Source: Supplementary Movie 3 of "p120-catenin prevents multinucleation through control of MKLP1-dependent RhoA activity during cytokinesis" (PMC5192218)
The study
The authors study p120-catenin, a protein known from cadherin-based cell-cell adhesion, in mouse and human cancer cells, and test whether it has a role in cell division and in the activity of the small GTPase RhoA.

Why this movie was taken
It is the untreated control, paired with a movie of cells given doxycycline. The cells are human U2OS cells carrying a doxycycline-inducible shRNA against p120 (p120-iKD); without doxycycline the shRNA is not induced. They express the RaichuEV-RhoA FRET biosensor. The single panel shows the YFP/CFP ratio in false colour, a readout of RhoA activity; no colour key is printed, but warmer colours presumably mean a higher ratio. The caption also mentions H2B-mCherry (chromatin) in white, which is not obvious in the frames checked. Each image comes from a sum of seven confocal sections 0.85 µm apart, 63x, one every 5 min. The printed clock (hours:minutes) runs from 00:00 to 13:55. Scale bar 20 µm.

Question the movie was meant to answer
Where in the cell is RhoA active, and how does this change over time as a control cell goes through mitosis and cytokinesis?

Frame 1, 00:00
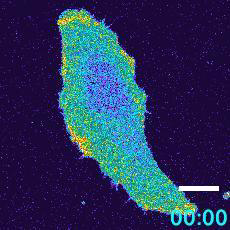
A human U2OS cell is using RhoA, a membrane-anchored GTPase switch, to control the contractility of its actin cortex. GEFs load RhoA with GTP and GAPs return it to the GDP form; active RhoA drives formins and, through ROCK, myosin II. In dividing cells generally, RhoA supports mitotic rounding, then Ect2 at the spindle midzone concentrates its activity at the equator, where it builds the contractile ring. The RaichuEV sensor folds when its RhoA moiety binds GTP, so a higher YFP/CFP ratio reports the local balance of GEF over GAP activity. Without doxycycline, p120 should remain present, so this cell sets the normal pattern against which p120 loss is judged.

The cell is in interphase: it is spread and elongated, over 100 µm long, with fine protrusions or retraction fibres along its edges and no rounding or furrow. RhoA activity looks modest through the cytoplasm and highest in short stretches of the margin, at both ends and in one strong patch along a flank, probably where the edge is protruding or retracting. The ratio is lowest over the presumed nucleus, where sparse sensor could make it unreliable. Nothing yet shows commitment to mitosis.

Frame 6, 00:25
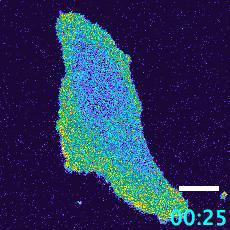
The cell is still in interphase and is remodelling its edge, with RhoA activity tied to a local advance. The flank that held the strongest patch of RhoA activity pushed outward, roughly 8-10 µm after allowing for slight field drift. Most of this came in the first 15 min, then the edge largely held, forming a broad lobe. Here the RhoA patch preceded protrusion of the same edge, although one event cannot show that such patches always do so or that RhoA caused the advance.

As the lobe spread, the concentrated patch gave way to a broader, moderate zone behind the margin, with flickering spots near the rim. In migrating fibroblasts RhoA activity is associated with protrusion as well as with tail retraction and ruffling [PMC4766498]; formins could start actin growth before Rac1 takes over, though Rac1 and actin are unseen. RhoA-ROCK contractility may then restrain the lobe.

The opposite flank barely moved and stays lower in activity. The low-ratio central area looks wider, but sparse sensor over the nucleus makes that uncertain. The cell shows no rounding.

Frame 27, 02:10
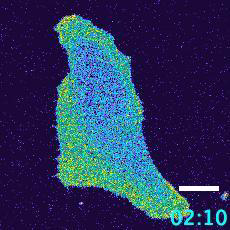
The cell is still in interphase, and its lobed flank is cycling between pulling back and pushing out while both ends stay roughly in place. Between 00:40 and 01:00 the lobe's corner was cut back to a slanting edge, and RhoA activity was concentrated along that edge. By 01:20 the margin had advanced again unevenly, with a strong rim. The rim was still strong at 01:50, before the corner filled out by 02:10, when the lobe's lower edge stood about 8 µm beyond its 00:25 position.

RhoA activity therefore accompanied withdrawal here, as well as the earlier advance. Both fit RhoA's two outputs: ROCK-myosin II probably pulls the edge in, while formins may help restart actin growth. As before, activity became broad and moderate once the lobe had spread, so GEF activation is probably local and brief, with GAPs returning RhoA to GDP. The cell shows no mitotic rounding, so this is the interphase baseline.

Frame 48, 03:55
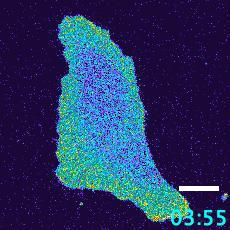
The cell remains in interphase and has settled into a steadier shape, with the large lobe cycles giving way to edge adjustments of only a few micrometres. The lobed flank kept a broad zone of RhoA activity above that of the cell centre throughout. It looked strongest around 02:45, weaker by 03:00, partly restored at 03:20 and low again by 03:55, with a deeper dip at 02:35. Both ends and the cell centre rose and fell along with it, and so did the background speckle, so these swings are mostly frame-to-frame changes in the ratio measurement rather than GEF activation specific to the lobe.

The opposite flank, earlier quieter, formed a small bulge with high RhoA activity at its tip at 02:45 and along its rim at 03:20; by 03:55 the bulge had smoothed out. This is probably a small protrusion with local GEF activation, its fate set by the balance of actin growth and ROCK-driven contraction. With its two ends still extended and presumably adherent, the cell shows no mitotic rounding.

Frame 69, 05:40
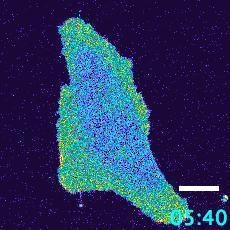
The cell is still in interphase, and RhoA activity is flaring briefly along parts of its margin on top of larger cell-wide swings. At the lobe corner it was strong across a broad zone at 04:10, well beyond what the cell centre showed, then weakened and returned as a thin rim at 04:50. The whole cell was low at 05:05 and partly recovered by 05:20, together with the background speckle, so that dip is probably measurement drift. By 05:40 a thin active line ran along the lobed flank, which had moved by no more than about 1 µm. This could reflect local ROCK-myosin II tension on an anchored edge, though myosin is unseen.

The opposite flank bulged again by about 2 µm and kept an active rim even through the global low, which favours persistent local GEF activation there. Beside the narrow end, a bright RhoA patch at 04:45-04:50 was followed first by a small advance, then by back-and-forth movement of about 2-3 µm, so it did not mark a clear withdrawal. Both ends remain extended, without mitotic rounding.

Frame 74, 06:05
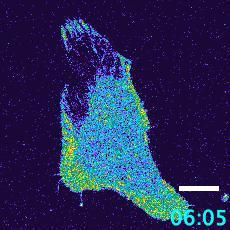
The cell abruptly lets go of its narrow end. From 05:40 to 06:00 it kept its spread shape, then within 5 min its body withdrew there by nearly 30 µm and also pulled in beside the upper part of the lobed flank. Membrane strands, probably retraction fibres, still trace the old outline, so the body shrank back while parts of the membrane stayed anchored.

Nothing in the RhoA signal clearly singled out the narrow end beforehand. It was slightly raised at 05:55, as it had been around 00:45 without any release, and the rise at 06:00 was shared by the whole cell, including its centre. At 06:05 activity was strongest along the remaining lobed flank and toward the other end, with no clear rim on the withdrawing edge. Contractile tension across the cell, released as adhesions gave way, probably explains this better than local RhoA activation at that edge; myosin and adhesions are unseen.

This could be the start of mitotic rounding, which in other cells couples adhesion loss to RhoA-driven cortical contraction. A migratory tail retraction is also possible, since the other end remains spread and chromatin is not visible.

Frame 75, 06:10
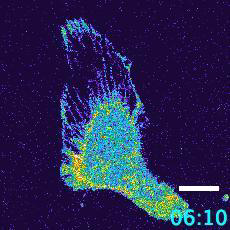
The cell is now pulling in from three sides, which makes mitotic rounding more likely than simple tail retraction. In 5 min the withdrawn end fell back another 10 µm or so, slower than the first release, while much of the lobed flank retreated by up to about 12 µm and the opposite flank by a few. Long, fairly straight retraction fibres now join the body to its old outline, so remnants remain attached and probably under tension. In other cells such fibres help guide spindle orientation and later respreading.

RhoA activity now forms a patchy rim on the retreating edge, absent at 06:05, and is strongest where the lobed flank is collapsing onto its remaining corner. This weakens the idea that release of existing tension explains everything: local GEF activation, perhaps cortical Ect2, may now be adding ROCK-myosin II contraction. The body's overall ratio also rose modestly. The far end remains spread with high activity, and without visible chromatin, mitotic entry is unconfirmed.

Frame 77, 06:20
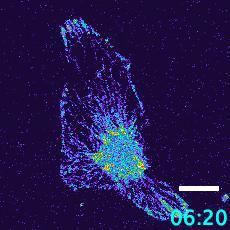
The cell has now let go on all sides and gathered into a compact body about 25-27 µm across, so I read this as mitotic rounding: a migratory tail retraction would have kept a spread front. Apoptotic shrinkage is less likely, with no clear blebbing, but chromatin still does not confirm mitosis. From first release to round took 15-20 min, close to the 14 min reported for HeLa cells [PMC3763371].

The release was sequential. By 06:15 the lobe corner had emptied to retraction fibres, while the far end held on through a narrowing neck; by 06:20 that end had emptied too. RhoA activity was high in the corner at 06:10 and in the far end at 06:10-06:15, before each withdrew, but by 06:15 the far end was no higher than the main body. A cell-wide rise with local peaks fits this best. In HeLa, Ect2 leaving the nucleus in prophase activates RhoA for rounding [PMC3763371], and RhoA is most active at fast-retracting edges [PMC4910015]; Ect2, myosin and adhesions are unseen here.

The body's ratio peaked at 06:15, then fell to a moderate level with a few active patches at its margin, some where fibres converge. Cortical tension may concentrate there. No equatorial zone of RhoA activity is present yet.

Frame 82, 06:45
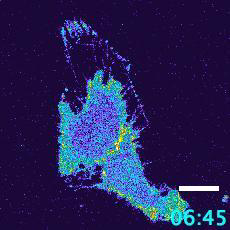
The cell has divided, which confirms the rounding was mitotic, and its two daughters are already respreading. The body stayed compact until 06:30; by 06:35 it had cleaved in two, so most visible ingression took 5 min or less. The daughters lie roughly along the mother's old long axis (within about 10-15°), with the cleavage plane across it. At 06:25 RhoA activity was strongest on two opposing flanks that lie within about 10° of the later cleavage plane. This fits Ect2-driven activation building the contractile ring, but patches were scattered again at 06:30, so a sharp equatorial zone was not captured.

By 06:40 the daughters had widened and met, with RhoA activity concentrated along their shared boundary. That band persists at 06:45, probably residual furrow activity or signalling at a new contact; abscission cannot be judged. As in other cells, retraction fibres probably guide respreading: one daughter has refilled the far end, the other the lobed flank, but not yet the narrow end. Ratios fell in both interiors but stayed higher at many margins.

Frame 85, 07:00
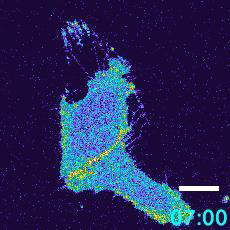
The two daughters are spreading into each other and sealing the gap between them, and the new contact is now the most prominent zone of RhoA activity. At 06:50 the far-end daughter pushed a process with a RhoA-active rim along the retraction fibre bordering the gap; by 06:55 only a small hole remained, and by 07:00 it had closed. The active line then ran almost continuously for about 35 µm, nearly flank to flank.

Because the line extended into the area where the daughters had just met, new contact signalling or two active edges pressed together explains this part better than residual furrow activity; its older part could still be a furrow remnant. In other cells RhoA supports actomyosin at young junctions, and p120 binds cadherins there, but neither is visible here.

Elsewhere, the other daughter advanced about 7 µm toward the narrow end along fibres, mostly after 06:55, at moderate activity. The margin beside the contact on the opposite flank drew inward, leaving fibres. Abscission still cannot be judged.

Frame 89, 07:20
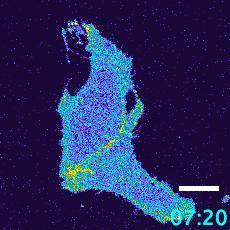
The daughter next to the old narrow end is reclaiming its mother's footprint, using the retraction fibres as tracks. It filled out its front by 07:05, sent a slim process along the outer fibre by 07:10, then by 07:15 had reached the old tip and broadened behind it, about 20 µm in all. Adhesion remnants left along fibres probably make this faster than spreading onto bare substrate. RhoA activity was moderately raised across the new extension at 07:15, then mostly fell, leaving a patch at the tip.

Where the contact meets the opposite flank, probably the far-end daughter extended another RhoA-active process along the fibres at 07:15-07:20, enclosing a new gap beside its sister.

The contact line stayed strong to 07:15, then thinned by 07:20, remaining strongest at the lobed-flank end. A general ratio dip at 07:20 contributes, but the line's excess over the neighbouring cytoplasm also shrank, so some GAP-driven inactivation as the contact settles is possible. No separation or abscission is visible.

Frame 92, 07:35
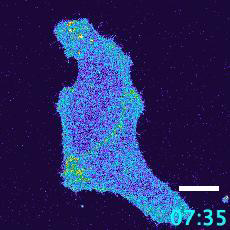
The daughters are extending their mutual contact while the daughter at the old narrow end finishes reoccupying the mother's footprint. The gap beside the opposite flank shrank by 07:25 and closed by 07:30. The line of RhoA activity then ran into the newly joined region, as at the earlier gap closure, which supports contact signalling or abutting active edges over a furrow remnant alone.

The line looked continuous at 07:25 and 07:30 but stayed weaker than at 07:00-07:10. By 07:35 it had faded further. Ratios fell across both daughters too, but the line fell by more than the cytoplasm beside it, so a real drop in RhoA activity at the contact is likely; whether GAPs or less GEF input caused it is unseen. Activity stays highest where the contact meets the lobed flank.

At the narrow end, the daughter spread sideways across the retraction fibres, bridging most by 07:30 and covering them by 07:35, roughly 15 µm in all. Small high-ratio spots remain there, perhaps fibre remnants or local RhoA activity at adhesions. Abscission still cannot be judged.

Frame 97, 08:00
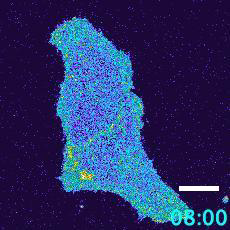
The daughter at the old narrow end is still respreading, but the advance is slowing into an interphase-like shape. The deep concavity left along its lobed flank filled by roughly 5 µm between 07:35 and 07:45, then largely held. No strong RhoA rim marked that advance, so high RhoA activity is not needed for this edge to move; Rac1-driven actin growth is a likely engine, though unseen. The far-end daughter also filled out its opposite flank by about 3 µm.

The line of RhoA activity between the sisters stayed in place, dimming at 07:45, recovering briefly at 07:50 and patchy at 08:00. Both cells rose and fell alongside, but even when the cytoplasm was about as bright as at 07:30, the line's excess was only about half. The contact has therefore quietened without disappearing, which favours weaker but continuing signalling there. At the opposite flank, a RhoA-active patch at 07:50 preceded a small cleft by 08:00, perhaps local contraction or uneven spreading.

Activity remains strongest near the lobed flank, including a compact focus inside the far-end daughter. That focus lies away from the contact line, so it is unlikely to be the midbody; abscission remains unresolved.

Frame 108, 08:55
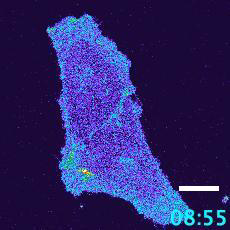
The daughters have largely finished respreading and now hold their shape while their shared contact is remodelled at its ends. The daughter at the old narrow end straightened its lobed-flank edge, filling the remaining concavity by about 2-3 µm, mostly by 08:20, without a strong RhoA rim. Anchored ends with tension along the edge between them could produce this smooth outline.

The line of RhoA activity between the sisters persisted for the whole interval, supporting a maintained contact rather than a fading furrow remnant. Its ends are less stable: the cleft at the opposite flank filled in, reopened by 08:30 and persists beside a RhoA-active patch at 08:35-08:45, while a small gap at the lobed-flank end appeared at 08:35 and closed by 08:45. Local actomyosin pull against young adhesion is probable, though neither is visible.

Ratios rose to 08:45 and fell everywhere by 08:55, so the contact's dimming need not be local. The compact focus stayed strong throughout, favouring a stable structure, perhaps sensor-rich membrane or a midbody remnant, over a brief RhoA pulse. Abscission remains unresolved.

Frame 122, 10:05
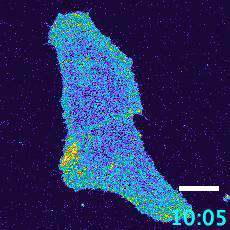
The sisters are shifting their border: the daughter at the old narrow end is gaining the opposite flank while the far-end daughter gives way. A RhoA-active patch formed at that end of the contact by 09:10-09:20 as the cleft there filled. By 09:30 the border met the flank about 12 µm closer to the far end, and it held near there to 10:05. The far-end daughter's adjoining margin drew inward, deepening a new notch with a fine fibre. Protrusion by one sister and contraction by the other could both contribute, but overlap may hide the true edges.

Near the lobed flank, a small hole opened in the contact at 09:05, largely closed by 09:10, reopened larger at 09:20-09:25 and closed by 09:30. Repeated opening is consistent with tension on immature adhesion.

Ratios sank to the lowest of the movie so far around 09:05-09:30, then rose throughout both cells after 09:35, and background speckle vanished and returned with them, so much of this is probably measurement drift. The lobed-flank zone rose further, suggesting added local RhoA activation without much edge movement. The compact focus became two by 09:35: one stayed near the lobed flank, while another appeared up to about 11 µm further inward at 09:45 and 09:55-10:00 but back near its start at 09:50, more like mobile vesicles or remnants than one fixed structure.

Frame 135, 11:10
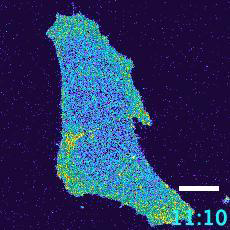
The daughter at the old narrow end is building on its gain at the opposite flank, sending a process past the notch beside its sister. Its corner was rich in RhoA activity at 10:25 and 10:50 but advanced little until 11:00; by 11:10 a RhoA-active process extended about 8 µm beyond the 10:05 corner, with most growth in the last 10 min. The old fibre there probably guided it. The far-end daughter's underside crept outward by roughly 2 µm.

In the far-end daughter, the strong zone near the lobed flank shifted up to 10 µm toward the contact's end by 10:50, leaving a weaker rim around the lobe. It stayed raised during the whole-cell low at 11:00, favouring local GEF activation, perhaps reinforcing the young junction. By 11:10 it continued into a streak along the contact.

The compact focus beside the lobed flank stayed in place to about 10:20, then could no longer be told apart from the active zone around it; the inner focus had already faded. Abscission remains unresolved.

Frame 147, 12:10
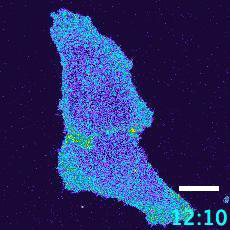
The sisters are rebuilding the opposite-flank end of their contact. The process from the daughter at the old narrow end stopped lengthening and broadened into a blunt lobe, while the notch beneath it, still open at 11:30, filled in part from 11:40 onward.

RhoA activity at the lobed-flank end of the contact kept changing shape: a thin line at 11:30, a compact patch at 11:40, then a narrow focus at 11:50. By 12:00 a nearly continuous, fairly straight active line spanned the contact for about 35 µm, and it stood out from the cytoplasm more than at any time since the first half hour or so after the daughters met. This fits junctional actomyosin tension pulling the contact taut, though p120, cadherin and myosin are unseen.

At 12:05 a broad patch formed beside the lobed-flank end, mainly in the apparent far-end daughter. By 12:10 the ratio had fallen across both cells, and background speckle fell too, so measurement drift probably contributes. Within that low, the patch stayed raised, as did a focus at the rebuilt end, favouring local GEF activation at the contact. The patch's width could reflect overlapping margins. Abscission remains unresolved.

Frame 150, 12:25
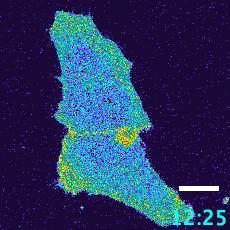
The strongest RhoA activity at the sisters' contact moves to its opposite-flank end, at least for these 10-15 min. The broad band at the lobed flank shrank to a narrow line by 12:15, so it was a burst of 10 min or so. Meanwhile the small focus at the rebuilt end brightened, then grew by 12:20 into a patch about 10 µm wide. The patch straddled the contact line at 12:20 and lay mainly on the far-end daughter's side by 12:25, which suggests overlapping margins or a ruffle carrying local GEF activation across the border.

The active line now runs almost straight between two bright ends. The lobe of the narrow-end daughter drew in to a pointed corner by 12:15, and the margin at the lobed-flank end is pinched. Both fit junctional actomyosin tension, though myosin is unseen.

Ratios and background speckle rose overall, but the far-end daughter's lobed margin rose further without advancing. Abscission remains unresolved.

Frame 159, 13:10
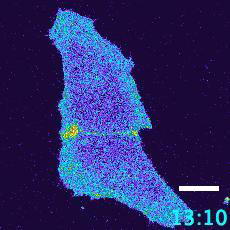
The strongest RhoA activity at the sisters' contact returns to its lobed-flank end, and the far-end daughter throws out a large, short-lived process. The opposite-flank patch largely dispersed by 12:30, and a focus grew beside the lobed flank on the narrow-end daughter's side by 12:40. From 12:45 to 12:50 this was a broad patch mainly on the far-end daughter's side; by 13:00 it lay mainly on her sister's. Overlapping membranes or ruffling could explain the crossing, with bursts of GEF activation ended by GAPs.

At 13:05 the far-end daughter's lobe had pushed a tapering process about 9 µm beyond its 13:00 edge, with a broad zone of raised RhoA activity behind it; by 13:10 it had been withdrawn completely. So fast a cycle suggests rapid actin growth that failed to anchor and was pulled back, probably by ROCK-myosin II, all unseen.

The pinched margin at the contact, still notched at 12:40, was smooth by 12:50 as the patch strengthened. The opposite-flank notch persists despite a brief flare in the neighbouring corner at 12:55. By 13:10 ratios and background speckle had fallen broadly, so measurement drift probably contributes, yet the patch and thin contact line still stand out, supporting localised junctional RhoA activity. Abscission remains unresolved.

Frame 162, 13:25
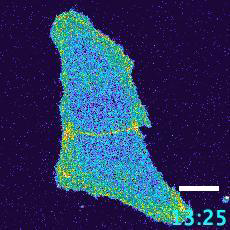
The sisters keep their strongest persistent RhoA activity where their contact meets the lobed flank. By 13:20 this patch lay mainly on the far-end daughter's side, then lengthened along the flank across both cells by 13:25. It remained strong during the whole-cell low at 13:20, supporting sustained local GEF activation. Its crossing again suggests overlapping membrane or ruffling.

The active contact line persisted but bent, as its opposite-flank end shifted about 2-3 µm toward the narrow end. Unequal pulling by the two cortices is possible, so a straight, taut contact is not a fixed state. The notch there remains open.

The far-end daughter formed a pointed corner beneath her lobe by 13:15, then drew it in by roughly 3-4 µm by 13:25, while the lobed flank above it pushed out by 1-2 µm and RhoA activity along that margin was high. ROCK-driven contraction at the corner and renewed actin growth along the flank could both contribute, but ratios and background speckle rose everywhere in that frame, so the marginal rise need not be local. Abscission remains unresolved.

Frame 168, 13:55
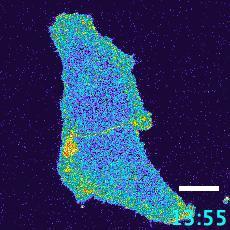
Seven hours after cleavage, the sisters remain joined along a RhoA-active contact, with further bursts at its ends and free margins. The lobed-flank patch stayed raised throughout, then by 13:55 strengthened and shifted about 7 µm onto the far-end daughter's side. GEF activation beside the junction, overlapping membrane or ruffling could explain this. The contact line was strongest around 13:35 and thinned by 13:55; interior ratios eased only slightly, so much of that thinning is local to the contact.

At the opposite flank, the narrow-end daughter's pointed corner broadened into a blunt, RhoA-active lobe, mostly in the last 10 min. A broad rim along the far-end daughter's corner at 13:50 preceded a pointed process about 6 µm long while the neighbouring edge drew in, consistent with formin-driven growth beside ROCK-driven contraction, both unseen.

Overall, this control shows marginal flares on top of cell-wide ratio swings, a cell-wide rise with local peaks during rounding retraction, only a hint of equatorial activity around rapid cleavage, then an active contact that weakened and strengthened again. Five-minute sampling could miss the furrow zone; abscission remains unresolved.

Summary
RhoA switches on where GEFs outweigh GAPs. In other cells it then drives formin actin growth and ROCK-myosin II contraction; here the sensor shows only the activity. From 00:00 to about 06:00 the spread interphase cell kept higher activity at its margins than at its centre, with brief local flares accompanying both protrusion and withdrawal (for example 01:00 and 04:10). Larger swings were shared by the whole cell and the background, so they are mostly measurement drift. At 06:05 the narrow end let go, leaving retraction fibres. The lobed flank and then the far end followed, and the cell was round by 06:20, while activity rose across the whole cell with local peaks. Two daughters were visible at 06:35, with cleavage largely completed within one frame interval. They touched by 06:40, sealed gaps between them by 07:00 and 07:30, and respread along the fibres, largely finishing by about 08:20. Their contact held a line of RhoA activity until 13:55: strongest around 07:00-07:10, weaker from about 07:35, faintest around 09:50-11:50, and strong again from about 12:00. Its ends flared and moved, especially beside the lobed flank. This suggests actomyosin tension at a young junction, although myosin and cadherin are unseen.

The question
The movie answers this partly. RhoA activity is marginal and intermittent in interphase (00:00-06:00), rises throughout the cell during rounding with peaks in the collapsing lobe corner (06:10) and the body and far end (06:10-06:15), and becomes patchy on the compact body (06:20-06:30). At 06:25 two opposed active flanks lay within about 10° of the later cleavage plane, but the patches were scattered again at 06:30, so no equatorial furrow zone was clearly captured. After cleavage, activity concentrated between the daughters (from 06:40) and persisted, with a long weaker phase, to 13:55. Five-minute sampling, drifting ratios, undetected chromatin and one cell limit staging, quantification and generality. Abscission was not resolved. In the paired doxycycline-treated cell, active patches shift around the dividing body and the boundary between its two halves is lost by about 05:25 on its own clock; one cell of each kind cannot establish p120's role.

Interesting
The daughters together rebuilt nearly the mother's outline (compare 00:00, 11:10 and 13:55), apparently along retraction fibres (07:20). Fibres and retained adhesions act as a memory of mother-cell shape in other cultured cells [PMC7614879]. I am confident of the reoccupation but only moderately of the cause here. Cutting fibres by laser while imaging integrin or paxillin would test it.

The RhoA-active contact lasted about seven hours, with a recurring patch at its lobed-flank end. It quietened after the daughters first met and strengthened again hours later, which a simply fading furrow remnant would not do. It could mark junction reinforcement or overlapping edges. I am confident that it persisted, less so of its identity. Imaging cadherin, p120 and a midbody marker, alongside a non-responsive sensor, would distinguish these.

De-adhesion was stepwise, but RhoA did not clearly announce each step: the narrow end let go without a distinct local rise, whereas the lobe corner (06:10) and far end (06:10-06:15) were high before they emptied, the latter no more than the body by 06:15. In HeLa cells RhoA is most active at fast-retracting edges during rounding [PMC4910015], so local activation may speed retraction once a cell-wide programme has begun, or may respond to it. My confidence in causation is low. Faster imaging with paxillin, local optogenetic RhoA activation and Ect2 or ROCK inhibition would test it.

